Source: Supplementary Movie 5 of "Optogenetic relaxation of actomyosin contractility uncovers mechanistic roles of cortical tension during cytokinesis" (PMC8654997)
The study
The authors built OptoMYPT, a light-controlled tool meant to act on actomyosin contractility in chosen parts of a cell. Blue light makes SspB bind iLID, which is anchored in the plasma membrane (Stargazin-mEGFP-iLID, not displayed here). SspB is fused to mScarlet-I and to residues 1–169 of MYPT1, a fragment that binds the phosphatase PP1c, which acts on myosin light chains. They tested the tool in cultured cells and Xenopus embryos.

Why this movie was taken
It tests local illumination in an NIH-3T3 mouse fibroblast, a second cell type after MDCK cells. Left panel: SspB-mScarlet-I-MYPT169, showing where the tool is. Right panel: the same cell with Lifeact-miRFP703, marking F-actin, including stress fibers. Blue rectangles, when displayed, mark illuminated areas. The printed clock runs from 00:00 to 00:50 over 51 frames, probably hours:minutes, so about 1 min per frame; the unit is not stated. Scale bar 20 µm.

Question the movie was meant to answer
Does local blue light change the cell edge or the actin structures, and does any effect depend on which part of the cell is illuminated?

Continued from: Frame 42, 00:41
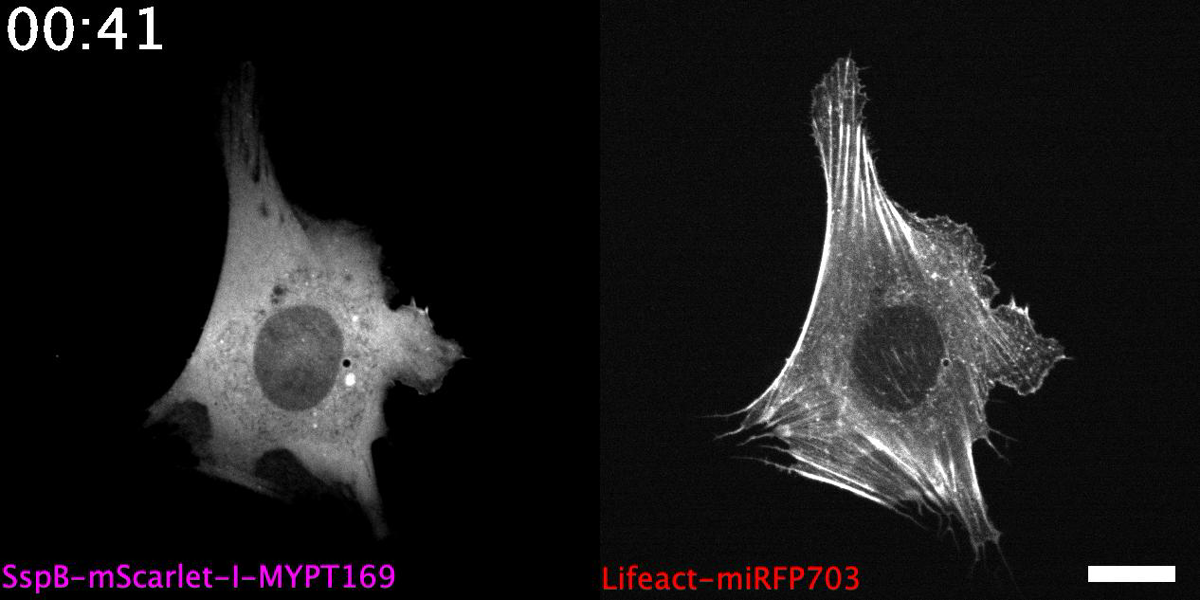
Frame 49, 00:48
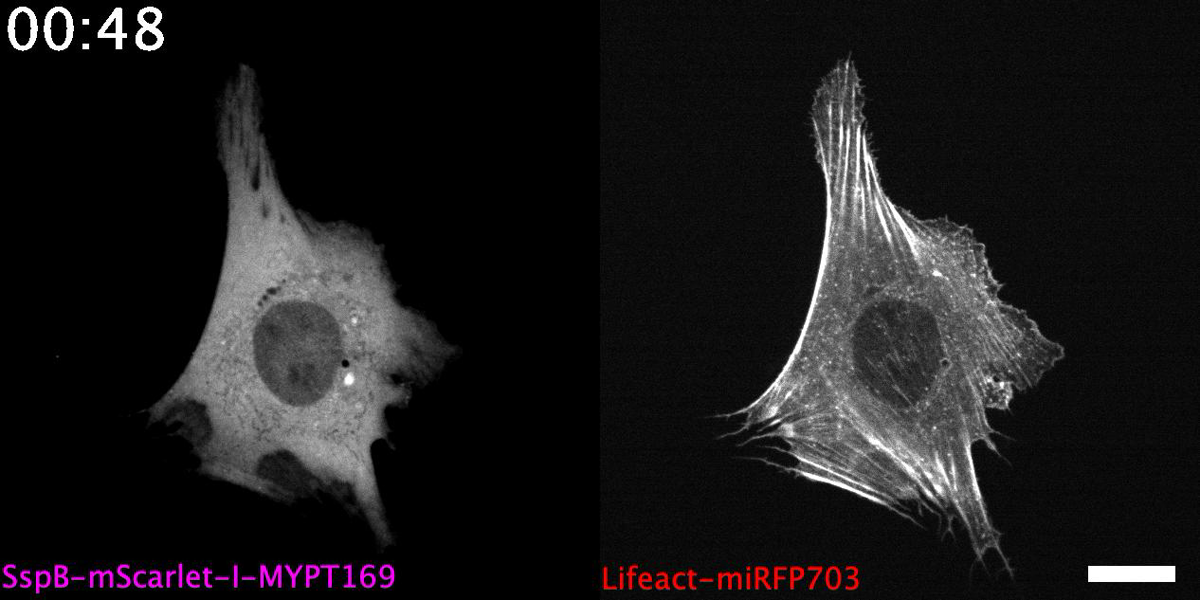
The released lobe does not recoil: over these seven minutes it flattens and keeps its place in the actin framework. The tool evens out between the former band and the cytoplasm by 00:42. The lobe's upper corner is reduced to one thin spike at 00:42 and then smooths, and the notch toward the upper protrusion largely fills in, leaving a broad-based, pointed lamella whose tip keeps almost the same reach and whose area barely changes. The early withdrawal I considered is therefore not supported. The tool goes on dimming in the lobe after it has evened out elsewhere, as expected if the lobe is thinning.

The straight, parallel Lifeact lines from the cell body into the lobe, already present under light, persist through 00:48 without becoming more aligned. Bundles formed during illumination, perhaps anchored at new adhesions, may therefore be what holds the spread area, with returning tension reinforcing them. Myosin activity and adhesions are not shown.

Below the lobe, a small projection appears by 00:44, folds into an actin-dense ruffle by 00:46 and compacts by 00:48. The web at the cell's lower corner gains another 2 µm by 00:43, then holds. Protrusion thus continues without recruited tool. The inward-curved bundle holds; fibers over the nucleus persist with less contrast than before light.

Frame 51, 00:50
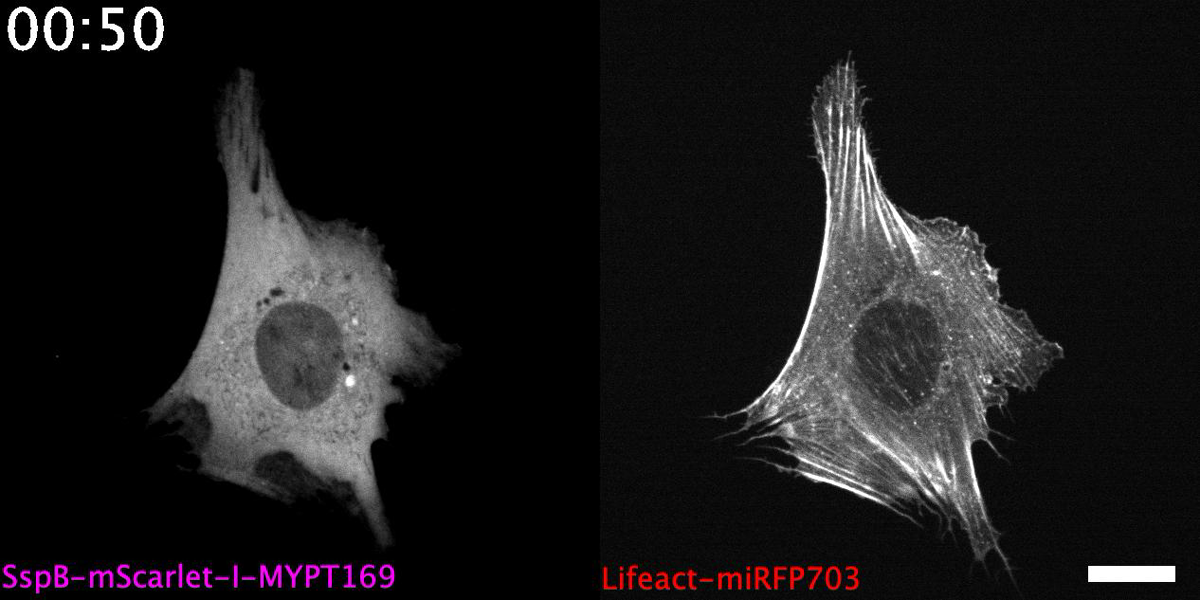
The cell ends the movie with the lobe it gained under light still in place, about nine minutes after the tool left the membrane. The lobe's tip keeps its reach, and the parallel actin lines laid down during illumination still run into it, which suggests that the new area has been stabilized, probably through adhesions. The tool stays evenly cytoplasmic, so ongoing recruitment is not what holds the lobe out.

The small ruffle below it collapses: its actin condenses at 00:49 and has largely dispersed by 00:50, the same short life as the ruffles before illumination. The web at the lower corner also stays out.

Taken together, local light was followed by sustained spreading at an already active flank, while the equally lit inward-curved bundle held. Thin fibers beside the nucleus faded within the band, and those over the nucleus remain with reduced contrast. The response thus probably depends on local actin organization. Lower myosin activity is the likely cause, but one cell whose lobe began as a spike already forming before light, with no tool lacking MYPT169 shown beside it, cannot exclude spontaneous spreading or an effect of the light itself.

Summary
A fibroblast's shape depends on myosin pulling stress fibers against adhesions while actin polymerization pushes the edge outward. MYPT169 binds PP1c, so recruiting it to the membrane should dephosphorylate myosin and lower tension nearby. Before light (00:00–00:10), short-lived ruffles formed and collapsed at several edges, and one flank crept outward at about 3 µm² per minute, while the stress fibers held. At 00:11, the tool concentrated in the lit band within one frame and was depleted elsewhere, as expected for diffusion and capture. From a projection already forming just outside the band, the lit flank built a lobe that gained nearly 20 µm² per minute, reached about 15 µm beyond the old edge by 00:20–00:22, then held at 12–15 µm until 00:40. The equally lit inward-curved edge kept its position and thick bundle. At 00:41, with the light mark gone, most of the tool left the membrane within one frame, and the rest by 00:42. The lobe did not recoil: it flattened, kept the parallel actin lines it had formed under light, and held its reach to 00:50, probably stabilized by adhesions.

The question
Partly. Local light was followed by sustained spreading several times faster than baseline (compare 00:00–00:10 with 00:11–00:22). Actin lines organized in the new lobe from about 00:25. Thick bundles did not dissolve; thin fibers beside the nucleus faded within the band around 00:28–00:38, and fibers over the nucleus lost some contrast from about 00:40, though a small focus change could contribute. Position seems to matter: within one band, the active flank advanced while the bundle-lined edge held. A phosphatase held at the membrane may not reach myosin inside thick bundles. However, only one band was tested in one cell, the flank was already protrusive, and the mostly unlit upper protrusion also gained about 70% in area from 00:17 to 00:31, so location is confounded with prior activity and time. Myosin phosphorylation and force were not measured. A companion MDCK movie includes a tool lacking MYPT169: its lit edge did not advance, whereas the lit edge with MYPT169 did, although that edge was already advancing before light. Release at 00:41 shows that recruitment reverses; the shape change did not by 00:50.

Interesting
First, the lobe outlasts recruitment (00:41–00:50). The lit edge in the companion MDCK cell with MYPT169 likewise kept its area for about 10 min after release. New adhesions formed during low contractility could explain this. The persistence is clear; the mechanism is a guess. Image paxillin and a myosin light-chain marker after release, and repeat with a myosin inhibitor added at release.

Second, the cell's projected area rises by about 3% at its peak and ends about 2% higher, although the lobe and upper protrusion together gain roughly 300 µm². The unlit lower protrusion shrinks, the long arm's tip ends 2–3 µm further back, and other margins narrow. Shared membrane or cytoplasm may limit spreading, so a gain at one edge costs another. The lower protrusion and arm tip were already drawing back before light, so I am confident of the balance but not of its cause. Membrane-tension imaging with unlit controls would test this.

Third, a web of membrane advances about 5 µm along retraction fibers at the unlit lower corner, starting at 00:40 and stopping by 00:43, around the time of release. Redistribution of tension as the lit region changes is possible, but the start precedes the visible release, so coincidence is likely. Repeated light pulses in one cell would show whether it recurs.

